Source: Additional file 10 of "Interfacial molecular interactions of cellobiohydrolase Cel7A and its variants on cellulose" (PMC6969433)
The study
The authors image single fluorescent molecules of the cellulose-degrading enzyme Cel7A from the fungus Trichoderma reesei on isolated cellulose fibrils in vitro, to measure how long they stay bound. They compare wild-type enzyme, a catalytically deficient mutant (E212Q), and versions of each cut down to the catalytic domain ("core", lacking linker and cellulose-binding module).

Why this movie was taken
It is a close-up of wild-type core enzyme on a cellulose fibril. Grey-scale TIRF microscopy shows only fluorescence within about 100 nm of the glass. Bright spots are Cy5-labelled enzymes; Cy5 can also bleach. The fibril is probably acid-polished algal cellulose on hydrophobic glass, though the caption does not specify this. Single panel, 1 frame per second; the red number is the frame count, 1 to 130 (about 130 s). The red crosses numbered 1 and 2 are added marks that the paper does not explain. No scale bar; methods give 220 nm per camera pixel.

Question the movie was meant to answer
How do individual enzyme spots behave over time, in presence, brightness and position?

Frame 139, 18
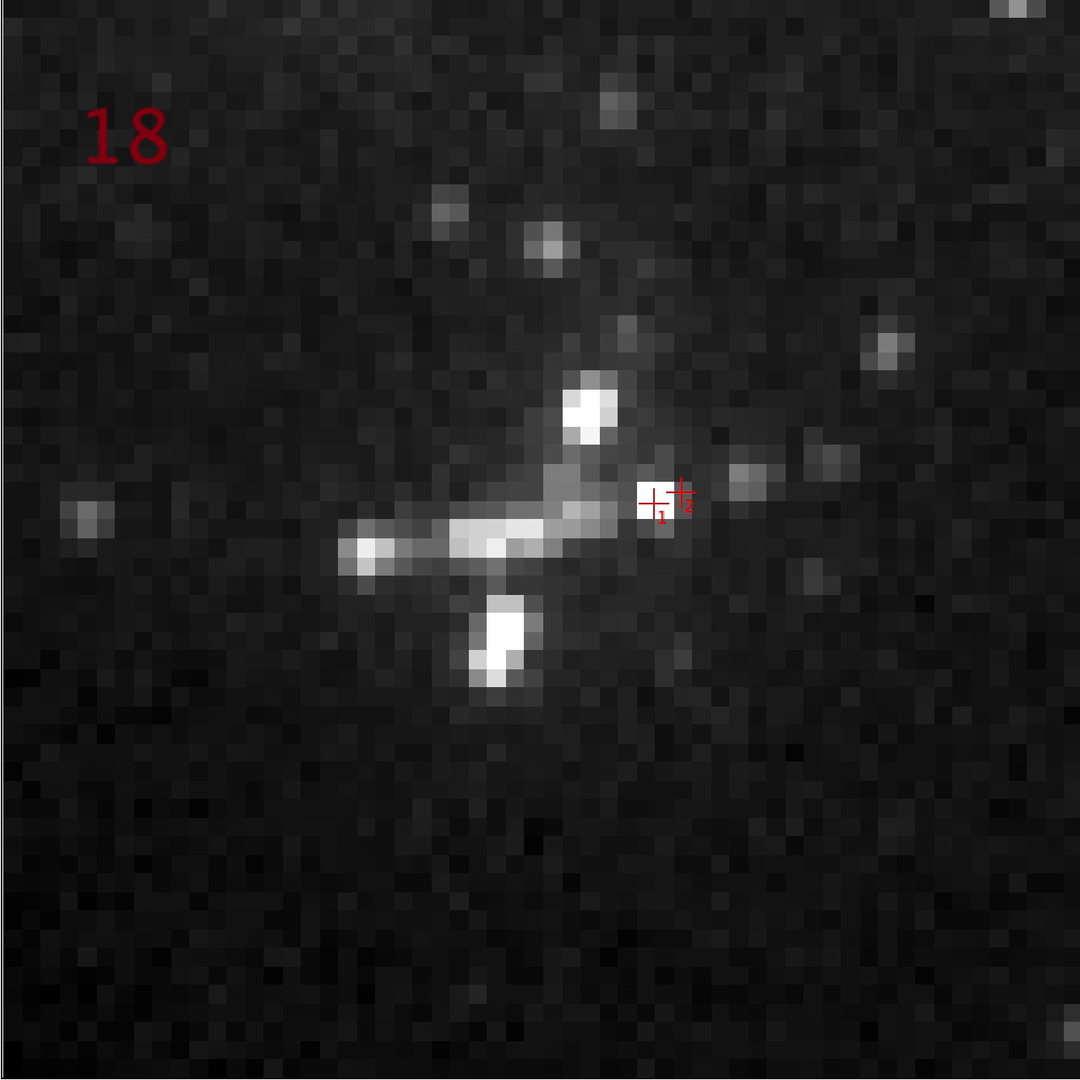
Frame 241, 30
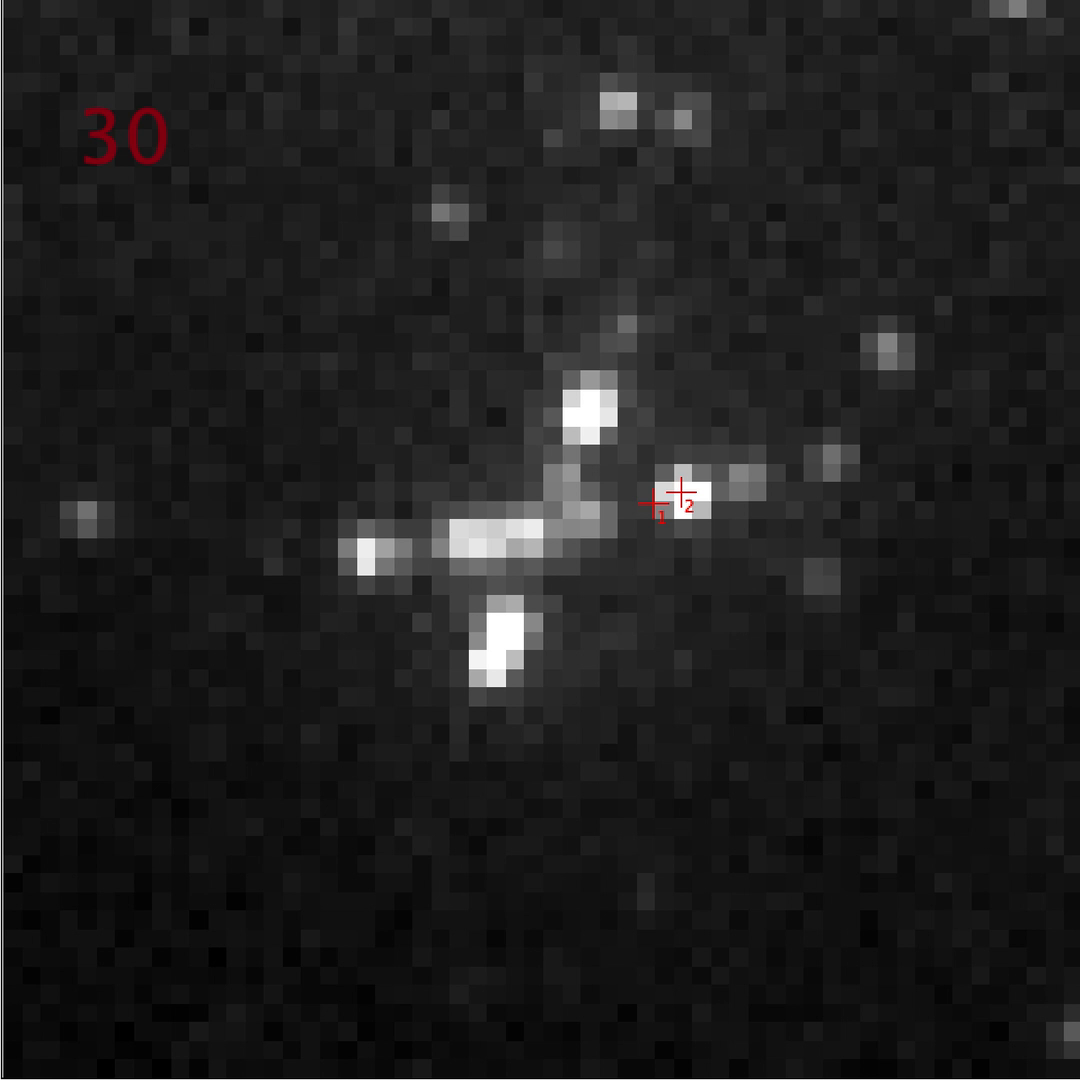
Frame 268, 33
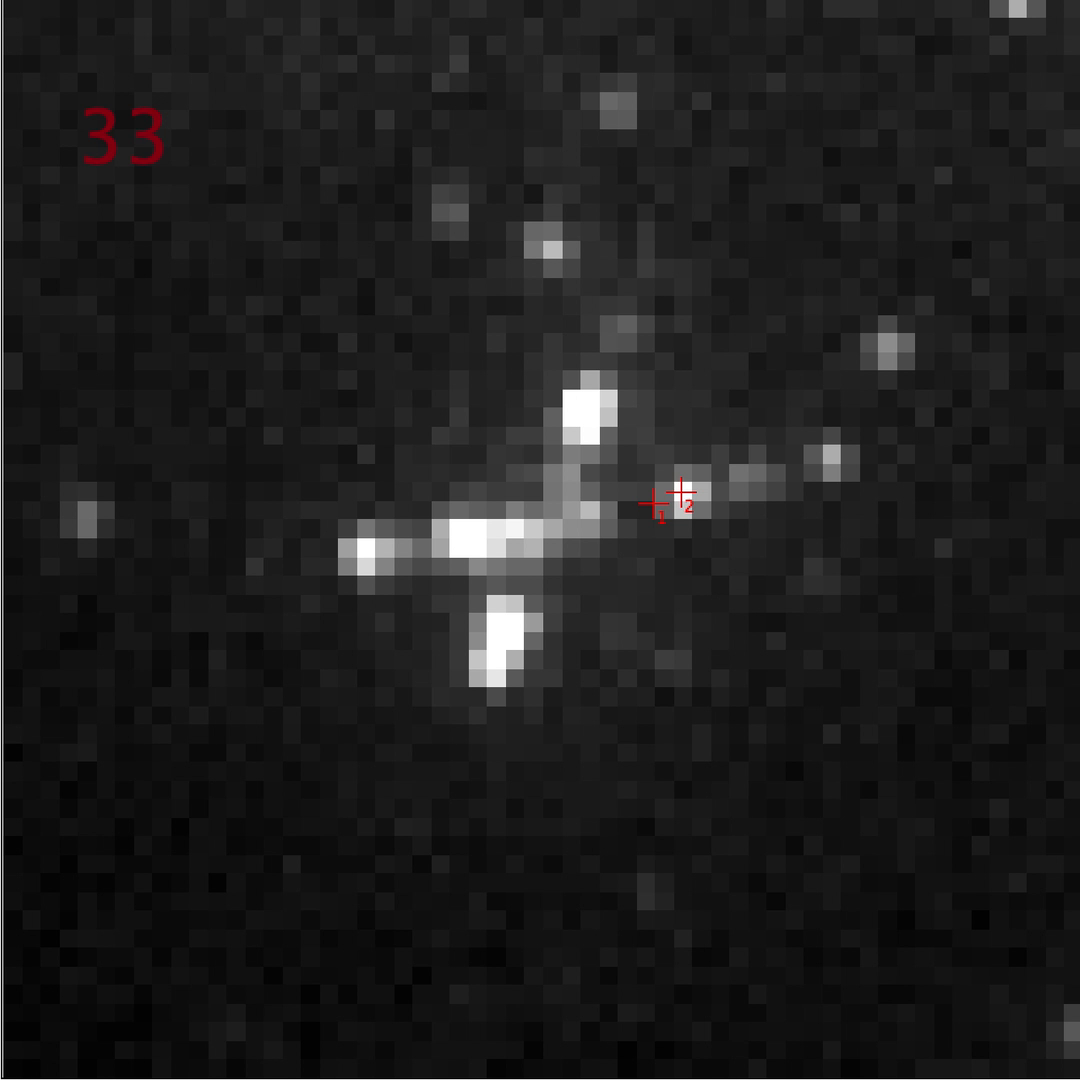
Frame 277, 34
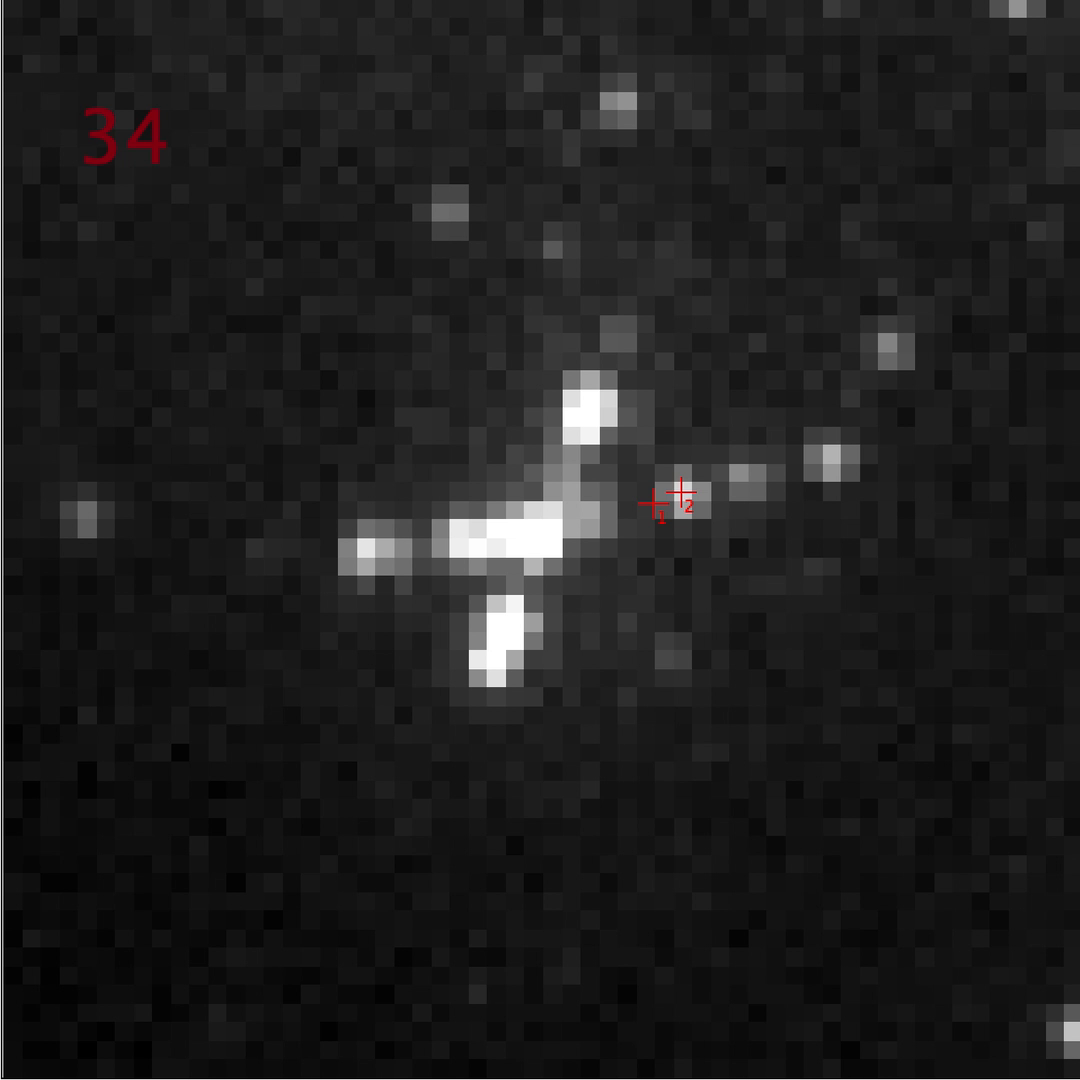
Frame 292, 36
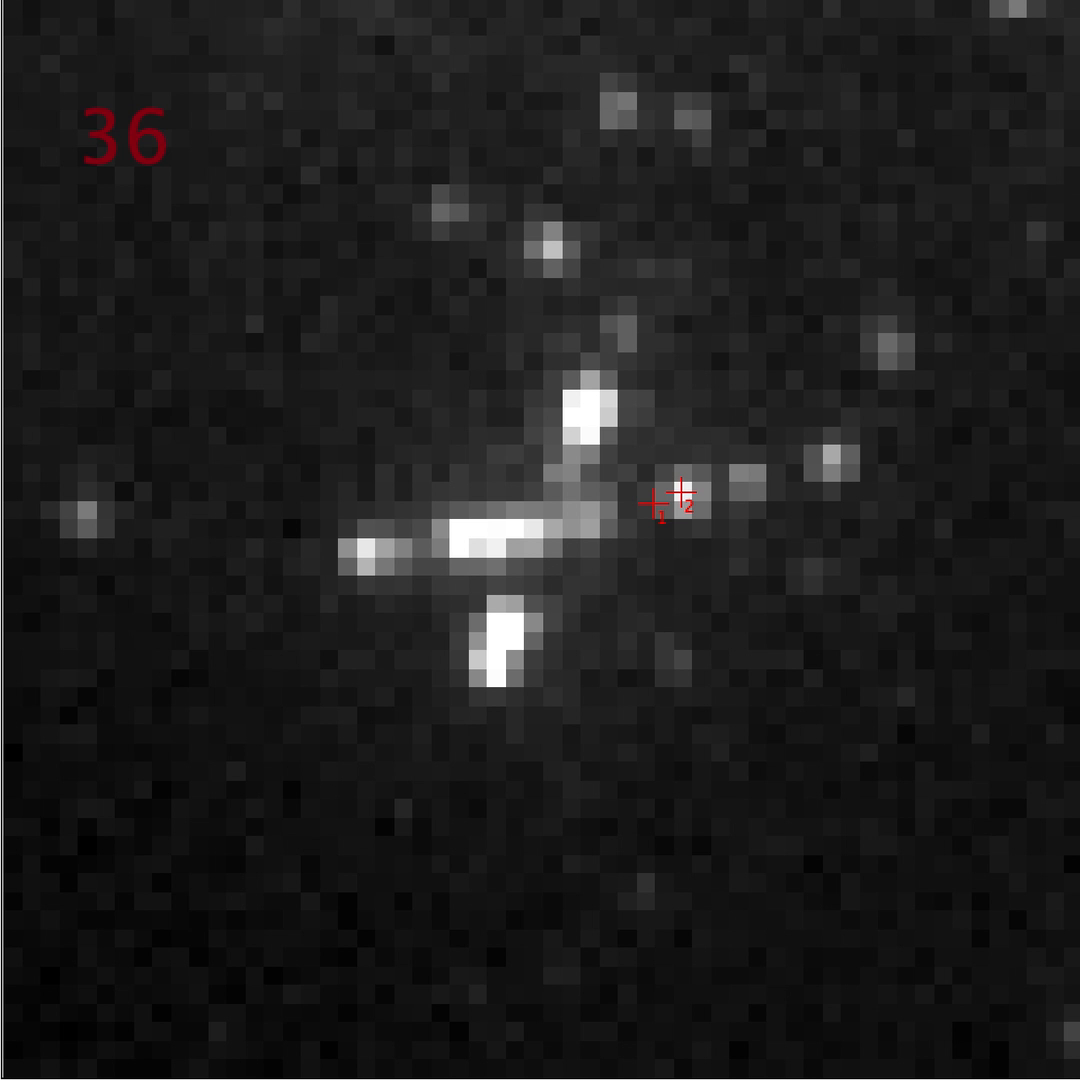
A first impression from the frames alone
A bright, probably multi-enzyme group relocates about 0.4 µm as a unit in about one second and then holds still for about 95 s. Seen: mark 1 is still bright at 27-28 s. At 29-30 s mark 1 is nearly dark and similar signal sits at mark 2, with no shift in the spot beyond. Established: Cel7A cuts at a few nm/s, so catalysis cannot carry it this far. Inference: several core domains, lacking a binding module, moved together by a hop or slide, or a small labelled fragment or aggregate moved. Co-movement is not expected if each enzyme holds the chain independently. Coincident loss and binding is still possible.

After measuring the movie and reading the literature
One enzyme spot hops along a cellulose fibril
In the one event examined, a glowing spot of cellulose-degrading enzyme vanishes and a spot appears about 0.35 micrometres along the fibril within about a second, but it had already lost half its light, so a moving group is unlikely, and the authors posted this clip as their example of such movement.

The question is whether a bright cluster of Cel7A core domains moved together along a cellulose fibril. Two tests decide it. Molecular identity across the hop cannot be tested at one frame per second in one colour. Equal brightness just before and after came out against a simple transfer.

The change of place is real, in one event. The fitted spot centre moves 1.58 pixels, about 348 nm, between clock 28 and 30, along the row of spots that marks the fibril. Five of five distant landmarks stay put. At clock 29 both sites are lit, and two fixed sites fit that image better than one spot halfway. Hydrolysis is far too slow to do this.

The group reading does not survive the brightness trace. The source at mark 1 loses half its light at clock 24, five seconds before the hop, leaving about 640 units. Just after the hop the new site shows 1483, then falls over four seconds to about 614 and stays there until roughly clock 80. The still frames missed the drop between. Most likely one or two labelled enzymes moved, with a short-lived extra signal at the new site. That extra signal is unexplained, and the unit is not calibrated: other steady spots are dimmer and one arrival is brighter.

A loss and an unrelated arrival remain a serious rival. In four whole-field movies I counted brightness-matched loss and gain pairs, with later lags as the chance level: 4 vs 1.1, 8 vs 1.3 and 18 vs 5.6 in three wild-type core movies, 7 vs 1.9 in one dead core movie. About half of these pairs lie at 1.2-1.6 pixels, where spots merge, and the main event lies there too. The search was adjusted so that it finds the main event, was not limited to fibrils, and saw only one frame in five. It supports, but does not prove, short-range relocation that needs no catalysis.

This is not new in kind. The authors caption this file as lateral translation along a fibril and call such events rare. PMC8390518 reports sudden jumps in 7.3% of quantum-dot-labelled Cel7A molecules, reads them as release and rebinding, and says larger ones were probably missed. What remains is one longer apparent hop by an enzyme without its binding module, and a hint from one dead-core movie.

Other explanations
1. Unrelated loss (unbinding or bleaching) at site 1 and fresh binding at site 2 in the same second: about 32%. For: brightness doubles instead of matching; durable arrivals are common in this view (26 gain tracks in 130 s); the authors chose the clip. Against: alignment with the fibril, equal plateaus, the excess in whole movies.
2. Multi-enzyme group or aggregate moving as a unit: about 6%. For: 1483 just after the hop. Against: source already halved; later plateau is one step.
3. Loose fibril tip or labelled fragment shifting: about 6%. For: the authors saw fibrils kink within 1-3 frames (Fig 9). Against: the next spots on the same line do not move. Additional files 11 and 12 were not opened.
4. Drift, overlay or display artefact: about 1%. Landmarks are stable.
5. Hydrolysis-driven sliding: effectively excluded; reported mean speeds are 0.25-7 nm/s.

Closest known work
Nearest: PMC8390518 (opened). Quantum-dot Cel7A on bacterial cellulose: jumps of more than 10 nm within two frames in 7.3% of molecules, mean 48.6±42.5 nm, also seen within 200 ms, read as dissociation and rebinding; search limited to 100 nm, with larger jumps said to have probably escaped. Same: sudden relocation too fast for catalysis, then renewed binding. Differs: intact enzyme, shorter distance, constant intensity across the jump, which this event lacks.
PMC6969433 (opened): the source; same movie, called lateral translation by its authors.
PMC13315674 (opened): Cel7A without its binding module moves like intact Cel7A; no match for jump or hop.
PMC8010709 (opened): nothing on fluorescence jumps in the searched passages.
Jung 2013, cited in the supplement, did not come up in search and was not read.
Left as new: at most a longer apparent hop by a core enzyme (1 event) and a pair excess in 1 dead-core movie.

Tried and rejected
Template matching to find this field in four whole-field movies gave no convincing match (best correlation 0.74). A loose pair search gave large excesses (62-178 at lag 1) but also counts spots that merge or split, so two-site photometry was required. That stricter version found nothing in the main movie, because the arriving spot's first position was halfway. After switching to the settled position it found 1 event, the right one, at 1 s sampling, and in 3 or 4 of 5 phases when thinned to 5 s: phases 0, 2, 3 and 4 found it, phase 1 did not. This tuning on the known event is a weakness. The injected-hop check was run only on the loose search. Additional files 11 and 12 and intact-enzyme movies were not opened.

